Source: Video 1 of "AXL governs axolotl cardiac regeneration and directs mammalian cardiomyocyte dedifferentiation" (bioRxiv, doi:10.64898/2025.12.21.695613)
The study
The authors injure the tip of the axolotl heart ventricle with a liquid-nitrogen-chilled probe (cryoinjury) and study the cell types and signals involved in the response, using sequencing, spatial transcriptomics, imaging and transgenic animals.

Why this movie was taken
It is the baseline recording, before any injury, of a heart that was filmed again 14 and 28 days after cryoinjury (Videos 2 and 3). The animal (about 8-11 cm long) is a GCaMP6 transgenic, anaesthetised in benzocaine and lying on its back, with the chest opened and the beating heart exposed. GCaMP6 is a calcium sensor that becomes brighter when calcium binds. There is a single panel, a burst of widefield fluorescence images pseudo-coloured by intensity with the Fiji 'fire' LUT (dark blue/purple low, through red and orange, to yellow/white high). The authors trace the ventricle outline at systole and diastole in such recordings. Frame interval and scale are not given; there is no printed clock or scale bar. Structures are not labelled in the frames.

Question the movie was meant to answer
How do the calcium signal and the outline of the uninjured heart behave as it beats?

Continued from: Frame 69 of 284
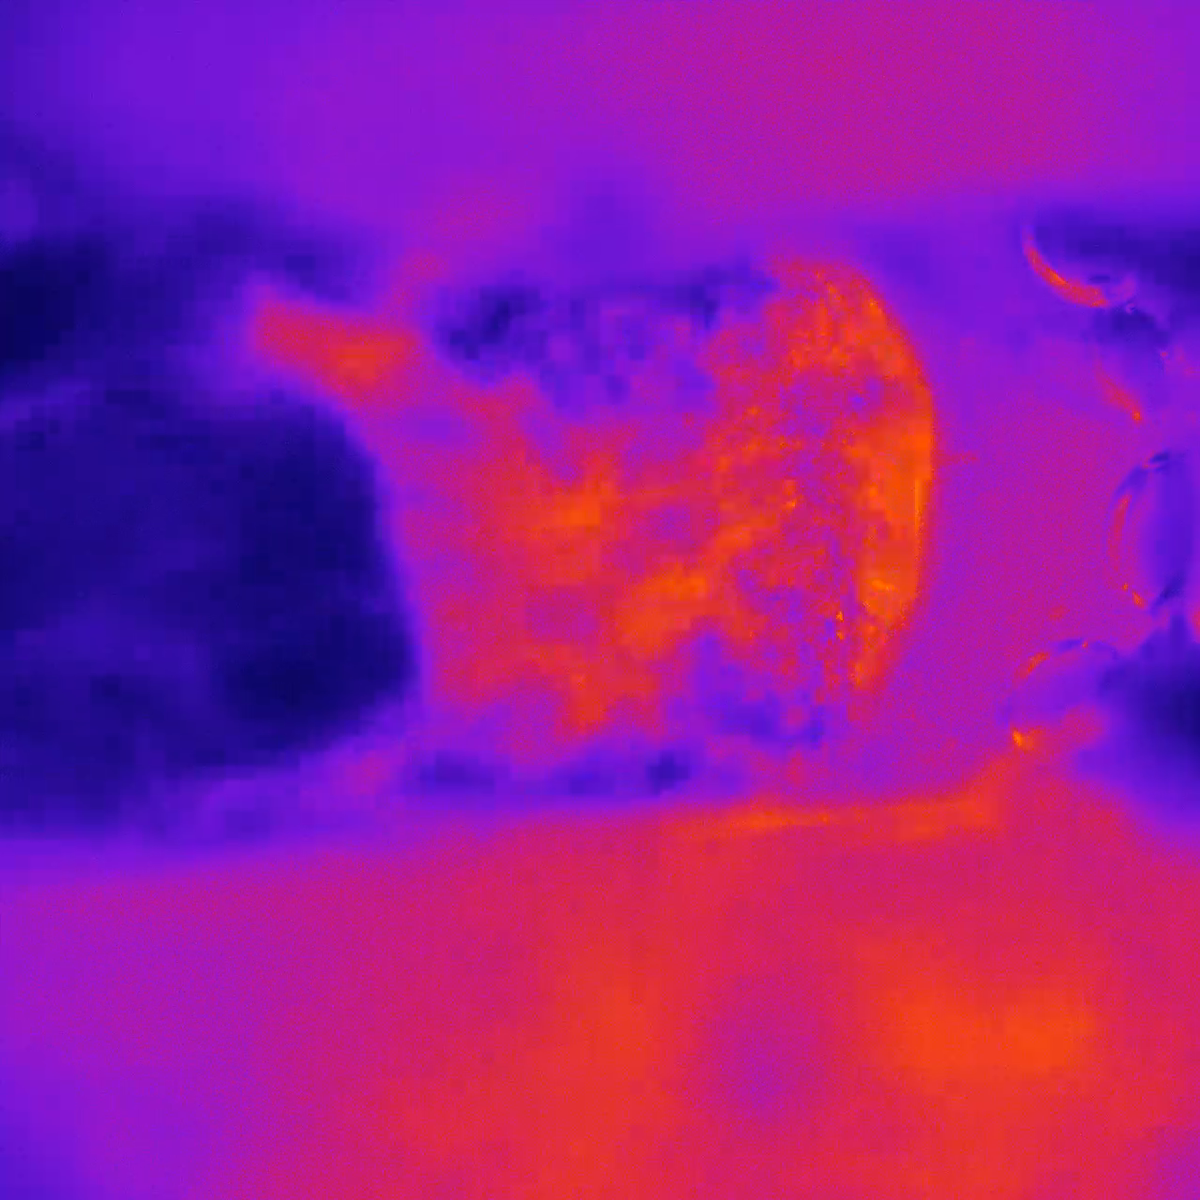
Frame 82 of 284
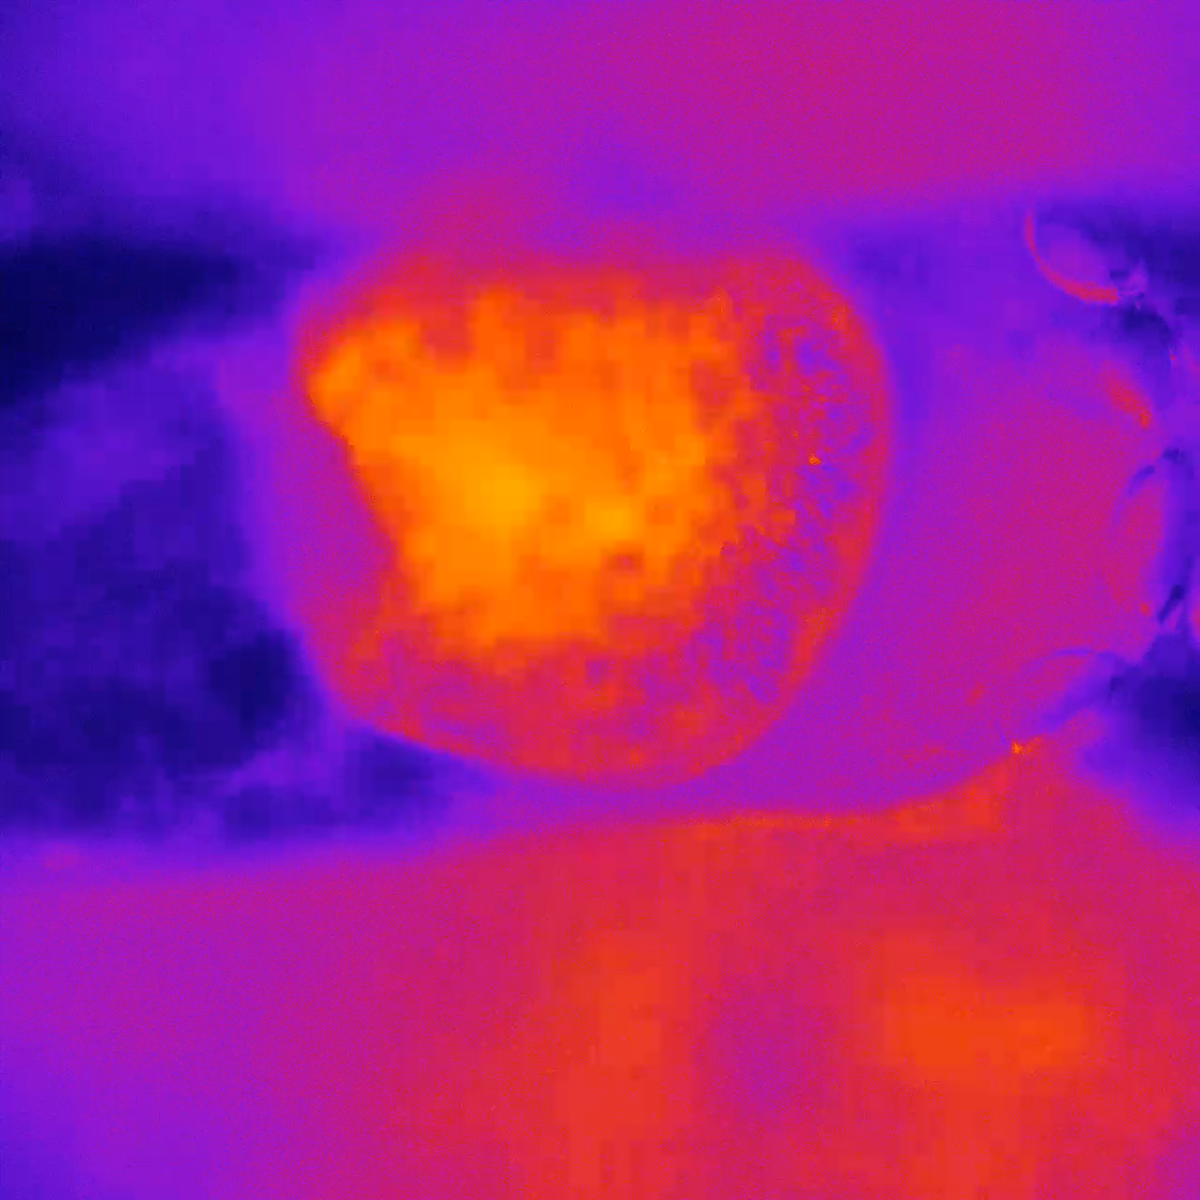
The ventricle fills to its most relaxed state and then fires again. GCaMP6 signal bottoms out while the presumed atrium gives up its dark blood and the ventricle extends toward it. Blood-darkened flanks and apical trabeculae surround a brighter central band at this stage. The presumed outflow strip again fades after the adjoining ventricular muscle, supporting its later activation.

The new calcium rise begins in basal and central myocardium and is faster than the preceding decline. The apical margin and one flank still lag slightly, as they did about 53 frames earlier, so both rhythm and activation sequence repeat. Because the lag recurs in the same places, fixed conduction paths are likely, but so is a fixed pattern of blood shading.

The free border moves baseward mostly as calcium rises, and the flank nearest the body wall rounds up, leaving the chamber about a tenth shorter than at its fullest. The base stays nearly still, so this is net shortening and probably early contraction, although rounding or tilt could contribute.

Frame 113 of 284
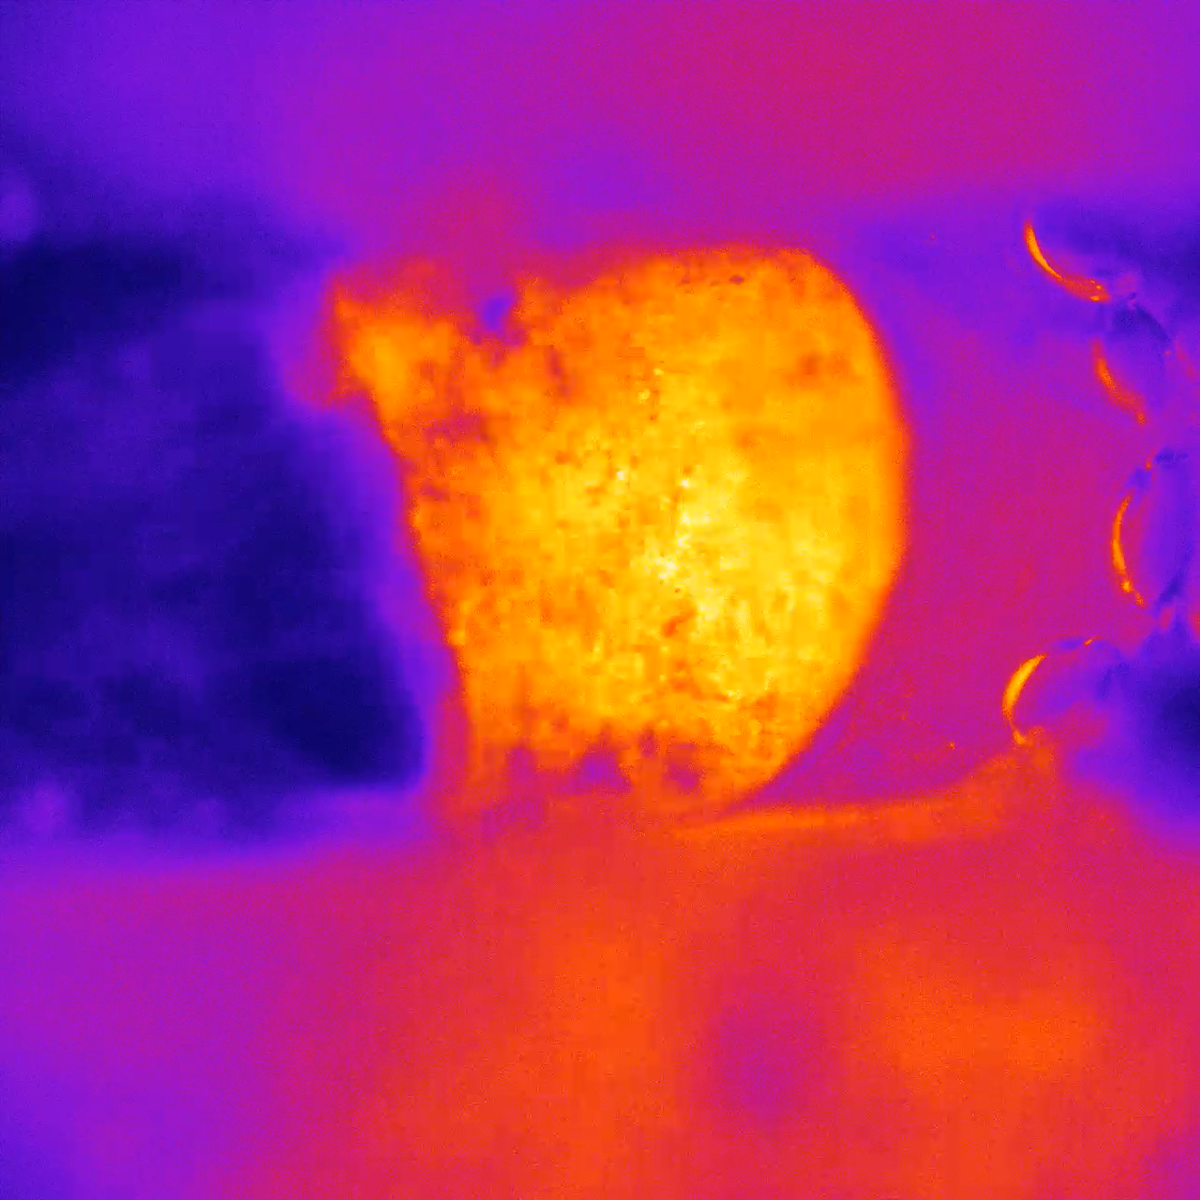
The ventricle goes through a full calcium upstroke, contracts and begins clearing calcium, reaching the same stage as about 52 frames earlier; pacemaking and coupling remain regular. GCaMP6 rises within a few frames to near the top of the display range, stays there for about a quarter of the cycle, then declines gradually.

The free border moves baseward through the upstroke and bright phase, then swings apexward as signal falls. The basal edge follows while the presumed atrium expands and darkens against it, probably refilling. The chamber first narrows as it shortens, which looks like contraction, and later widens across its flanks as its surface texture sharpens, so part of the later motion is probably tilt or lift.

Both flanks and basal myocardium dim first, and the apical half stays brighter, repeating the earlier order. The extreme basal margin stays dim while the apical rim is already bright, so I would refine "basal myocytes lead": activation appears first in basal-central muscle, not the whole base. That margin may be atrioventricular-canal or outflow tissue, or thinner, out-of-focus wall.

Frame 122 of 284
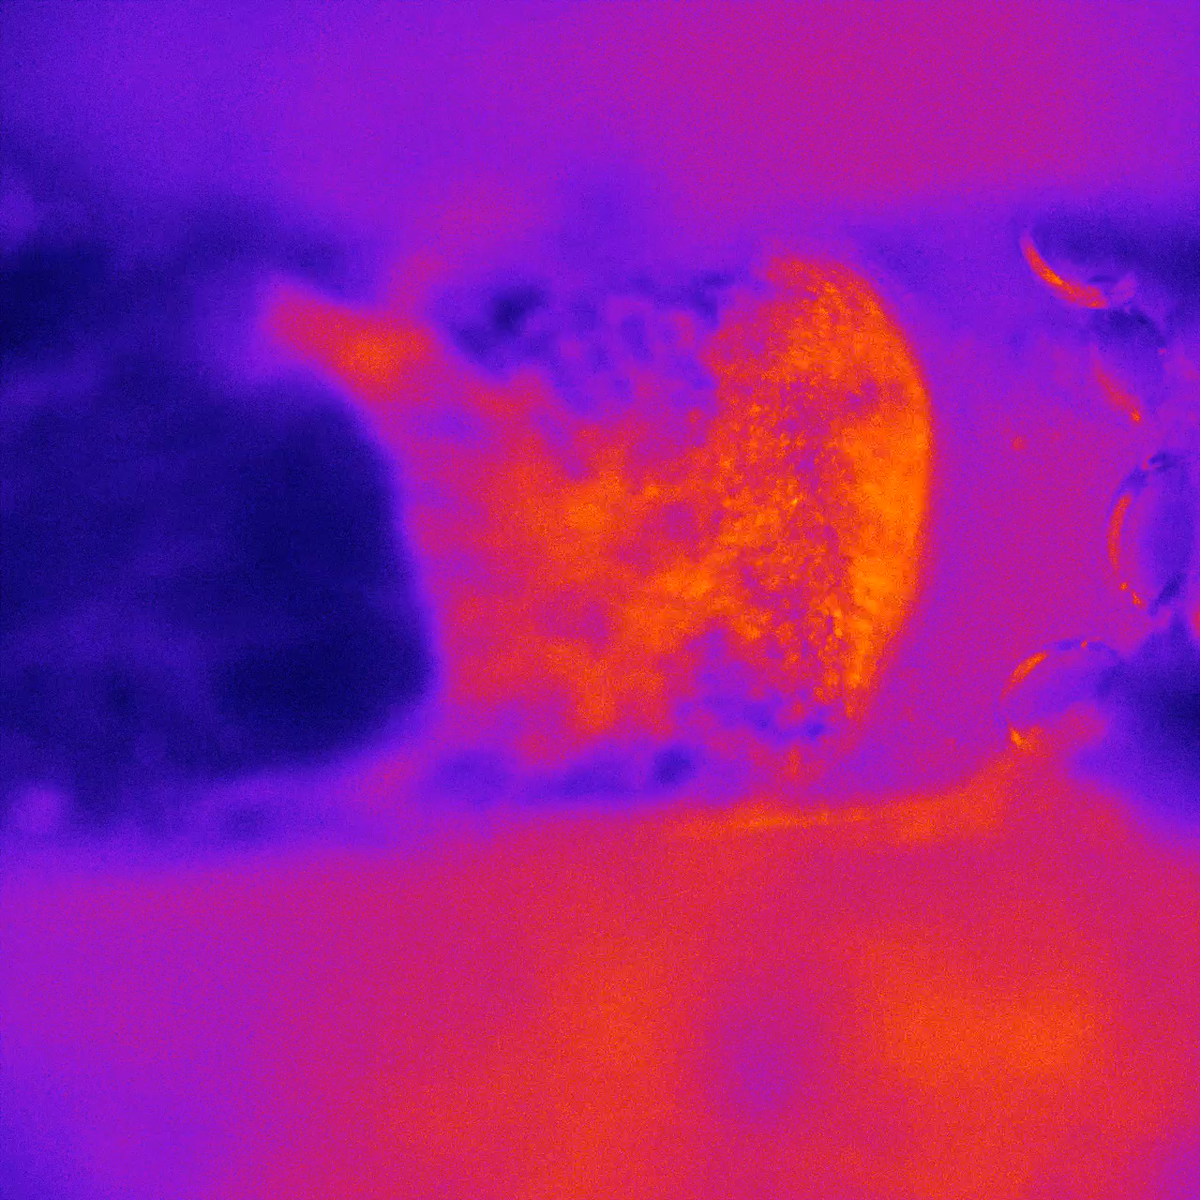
The ventricle moves from late ejection into relaxation and early filling, again about 53 frames after the same stage of the previous beat, so three cycles now agree. GCaMP6 signal declines gently at first while the outline barely changes, then drops steeply in the last few frames as the presumed outflow strip is drawn baseward and the atrial edge rounds back.

The dimming has two parts. The flank beside the outflow strip loses signal well before the basal edge retreats, which favours earlier calcium removal there, although early blood entry is possible. Later, dark patches merge along both flanks and a granular pattern spreads into the apical half, as expected if returning blood fills a spongy trabecular wall and its haemoglobin absorbs the light; myocytes coupled by gap junctions would probably dim more smoothly. The apical rim stays brightest, so its lag recurs, but fluorescence here overstates how far calcium has fallen elsewhere.

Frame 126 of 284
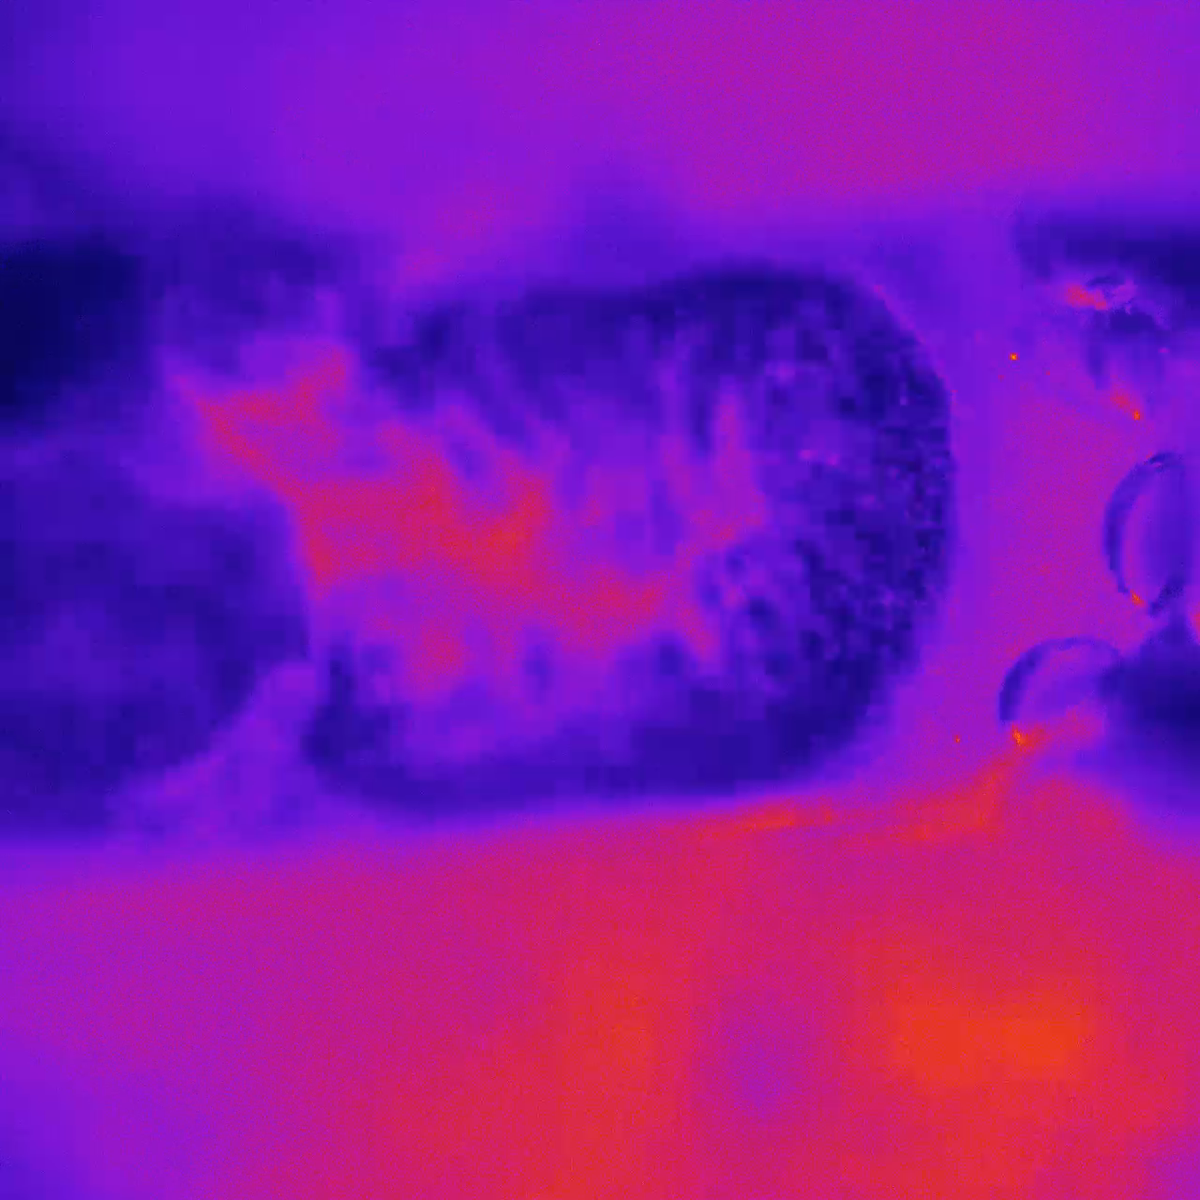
The ventricle is now filling rapidly: it lengthens by roughly a quarter as its basal edge retreats from the apex, the free border advances slightly and the flank near the body wall bulges. The presumed atrium shrinks and becomes less dark, which fits blood leaving it for the ventricle. Its brightening could also include an atrial calcium rise; in amphibians atrial contraction contributes much of ventricular filling, but these frames cannot separate the two.

The apical rim loses its GCaMP6 signal last, yet within about three frames it becomes among the darkest myocardium, dimmer than the neighbouring body tissue. Falling calcium should bring the wall toward resting fluorescence, so this reversal, with its coarse dark grains, points to blood entering apical trabecular spaces and absorbing light. The late apical dimming may therefore partly reflect late filling, not just late repolarisation. The central band stays brightest, and the presumed outflow strip dims less as it is drawn baseward.

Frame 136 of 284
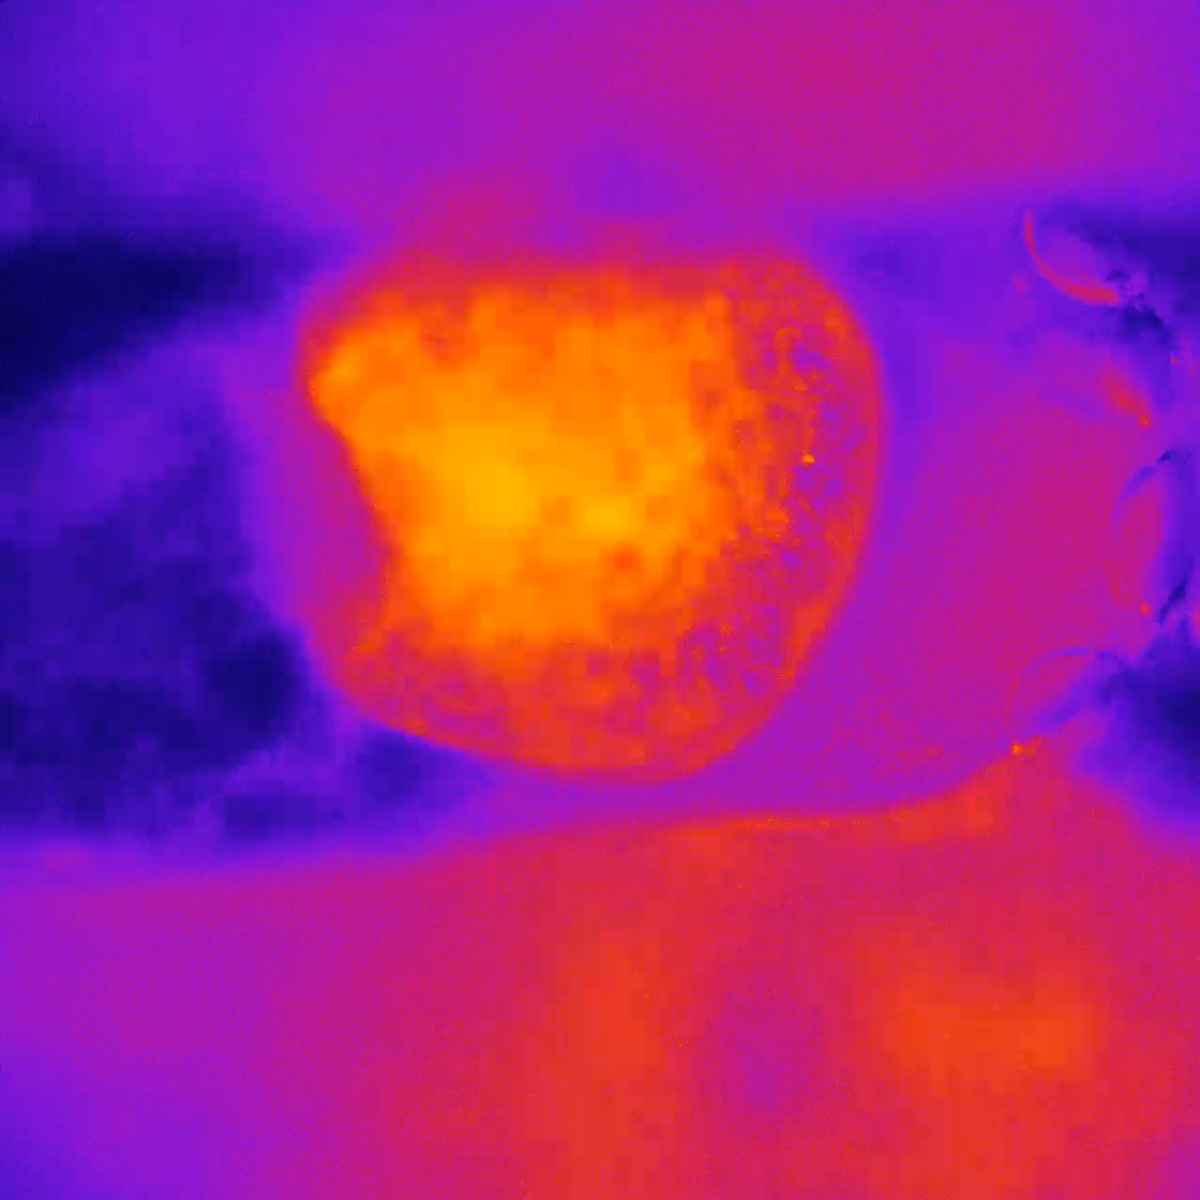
The ventricle reaches full relaxation and fires its next beat, again about 53 frames after the last, so the sinus pacemaker looks steady. GCaMP6 signal bottoms out as the central band fades, then climbs within about six frames, first gradually and then steeply, as expected when a spreading action potential opens L-type channels.

The basal-central muscle again appears to lead, but it was already the brightest region at the minimum, so a nearly synchronous rise would also show there first. At the apex, a thin outer rim becomes brighter than the grainy muscle just inside it. It may be outer muscle seen edge-on, without large blood-filled spaces; at about a twentieth of the chamber's length it is probably wider than the compact layer alone, which averages only about 16 µm in axolotls (PMC9705478). If so, blood masks the inner trabeculae and some of the apical lag is optical. That weakens the conduction reading without excluding it.

The free border moves baseward from the first hint of brightening, while the base, after its last filling movement, stays nearly still. The chamber is already about a tenth shorter than at its fullest with calcium only part way up, so contraction is beginning alongside the calcium rise.

